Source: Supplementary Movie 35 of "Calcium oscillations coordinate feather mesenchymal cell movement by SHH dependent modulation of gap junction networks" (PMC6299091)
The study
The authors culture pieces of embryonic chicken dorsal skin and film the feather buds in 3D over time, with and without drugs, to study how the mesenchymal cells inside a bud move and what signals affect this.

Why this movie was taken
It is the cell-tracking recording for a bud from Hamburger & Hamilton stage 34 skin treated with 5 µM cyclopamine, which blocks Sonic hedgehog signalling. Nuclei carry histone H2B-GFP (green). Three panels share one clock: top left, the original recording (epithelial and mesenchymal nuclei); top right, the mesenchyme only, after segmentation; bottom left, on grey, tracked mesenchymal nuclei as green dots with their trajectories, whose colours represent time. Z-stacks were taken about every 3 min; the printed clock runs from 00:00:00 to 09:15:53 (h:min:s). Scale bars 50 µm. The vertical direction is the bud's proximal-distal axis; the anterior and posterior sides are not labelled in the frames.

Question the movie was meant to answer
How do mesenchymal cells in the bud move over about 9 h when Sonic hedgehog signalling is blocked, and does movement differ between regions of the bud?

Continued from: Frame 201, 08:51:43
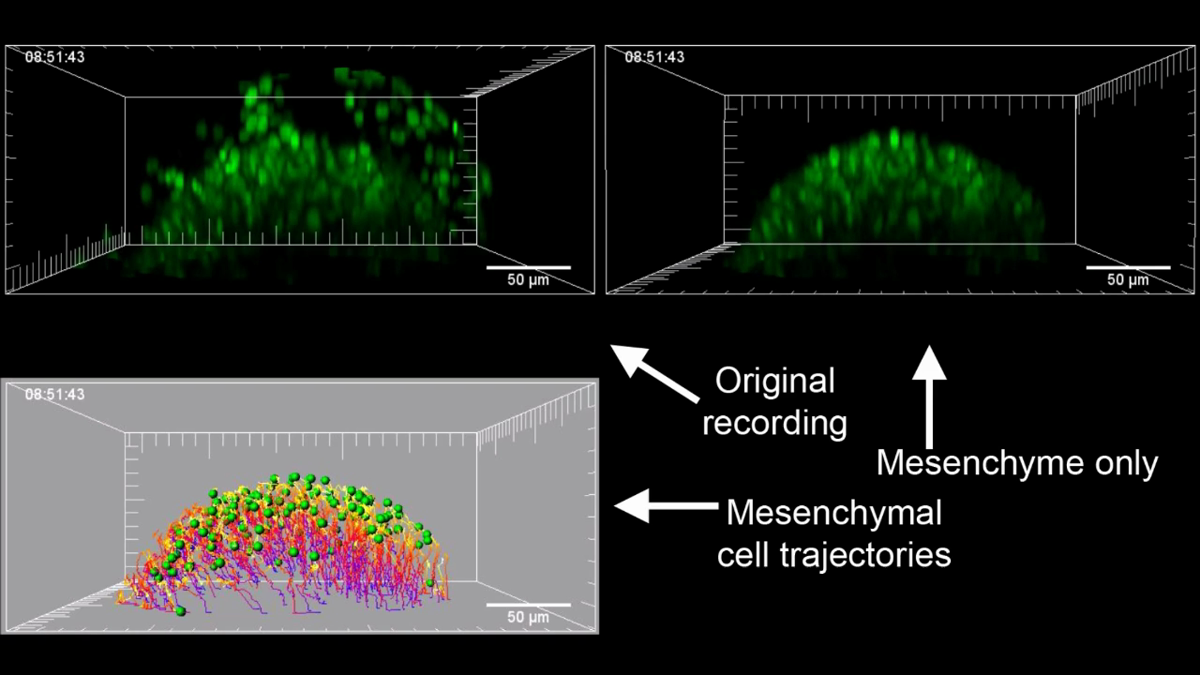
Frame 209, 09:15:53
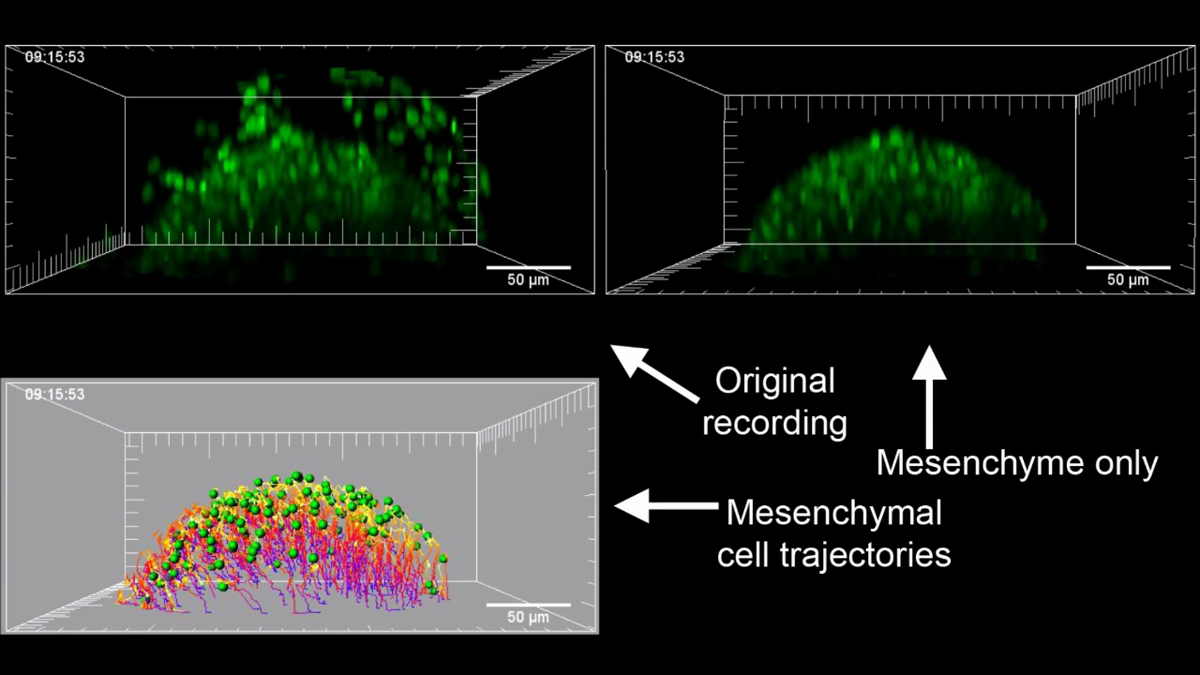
The mesenchyme pauses as the recording ends: its crest gains 1 µm at most in 24 minutes, and neither flank shifts clearly. Basal tracked nuclei appear and vanish on both flanks without matching tissue movement, which supports tracking loss as part of the apparent narrowing on the steep side.

The epithelium very likely still divides. On the steep flank, a nucleus absent from the segmented mesenchyme is narrow and intense at 08:55, as expected for a metaphase plate seen edge-on, and by 09:07 two bright bodies lie side by side there.

Over nine hours under cyclopamine, the crest rises about 30 µm, mostly in the first five hours. Tracks on the tapering side run long, nearly parallel and distal, those in the core slant toward the steep flank, and several on the steep flank hook, rising outward and then turning back. Distal displacement therefore persists with regional differences. The late part is largely a slight tilt of both layers toward the steep side, so active migration cannot be separated from tissue expansion or explant tipping, nor any effect of blocked Shh judged without a control.

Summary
A feather bud grows as an epithelial cover and a mesenchymal core that signal to each other, partly through Shh, which cyclopamine blocks here. The mesenchyme still shifts distally as a cohesive mass, its neighbouring nuclei largely staying together. Its crest rises about 24 µm by 05:18, roughly 4.5 µm/h and fastest between 02:09 and 03:01, then only about 6 µm by 09:15. Most of that late gain comes from a few nuclei on the tapering side of the crest. The steep flank broadens early, while the tapering flank catches up later, turning the lopsided mound into a more symmetrical dome.

After about 04:10 the bud also tilts. Steep-flank epithelium sinks about 10 µm by 07:43 while the tapering-side epithelium rises about as much, and the mesenchyme follows the same pattern more weakly; both layers turn by roughly 5° by the end. Epithelial nuclei over the crest rise about 20 µm against the crest's 30, stalling with it after 04:10. The uppermost epithelium is cut off by the imaged volume from about 04:00, but nuclei below that limit still show this. One mesenchymal and three epithelial cells very likely divide. Falling H2B-GFP signal and lost tracks make late basal changes uncertain.

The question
The movie answers this partly. Under cyclopamine, mesenchymal nuclei move mainly distally, leaving long, nearly parallel tracks on the tapering side and slanting ones in the core; comparing 00:00, 02:08 and 05:18 shows this best. Movement does differ between regions: between 02:09 and 04:10 the core and tapering side outpace the steep flank about twofold or more, and between 04:10 and 07:43 the tapering flank keeps rising while the crest stalls and the steep flank sinks. Uniform drift cannot explain these differences. Tilting of the whole bud explains much of the late pattern, so late regional differences need not mean that cells migrate differently. Active migration and tissue expansion remain unseparated. With the anterior–posterior axis unlabelled and no control, the movie cannot show what blocking Shh changed.

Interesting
1. Crest advance slows about threefold after roughly five hours, as the bud tilts toward its steep flank. The tapering side may be outgrowing the steep side, or the explant may be tipping; lost motility or declining health could also slow the crest. I am confident of the slowing and the opposite flank movements, not their cause. Matched untreated buds, drug washout, beads on bud and interbud skin to measure drift and tilt, and a taller imaging volume would help.

2. Cells appear to divide in both layers: a mesenchymal nucleus near 01:00 and epithelial nuclei around 01:12, 06:30 and 09:07. Some proliferation therefore probably continues without Shh response, but four events cannot give a rate, and dense mesenchyme could hide others. EdU and phospho-histone H3 counts in both layers, with and without drug, would test this.

3. By 05:18, tracked nuclei crowd distally with few below, and base signal has fallen to about a quarter of its starting value. Basal cells may fail to replace those moving up, or the core may be gaining matrix. Confidence is low, because bleaching and depth could produce the same pattern. Sectioning fixed buds with DAPI and matrix stains would settle it.

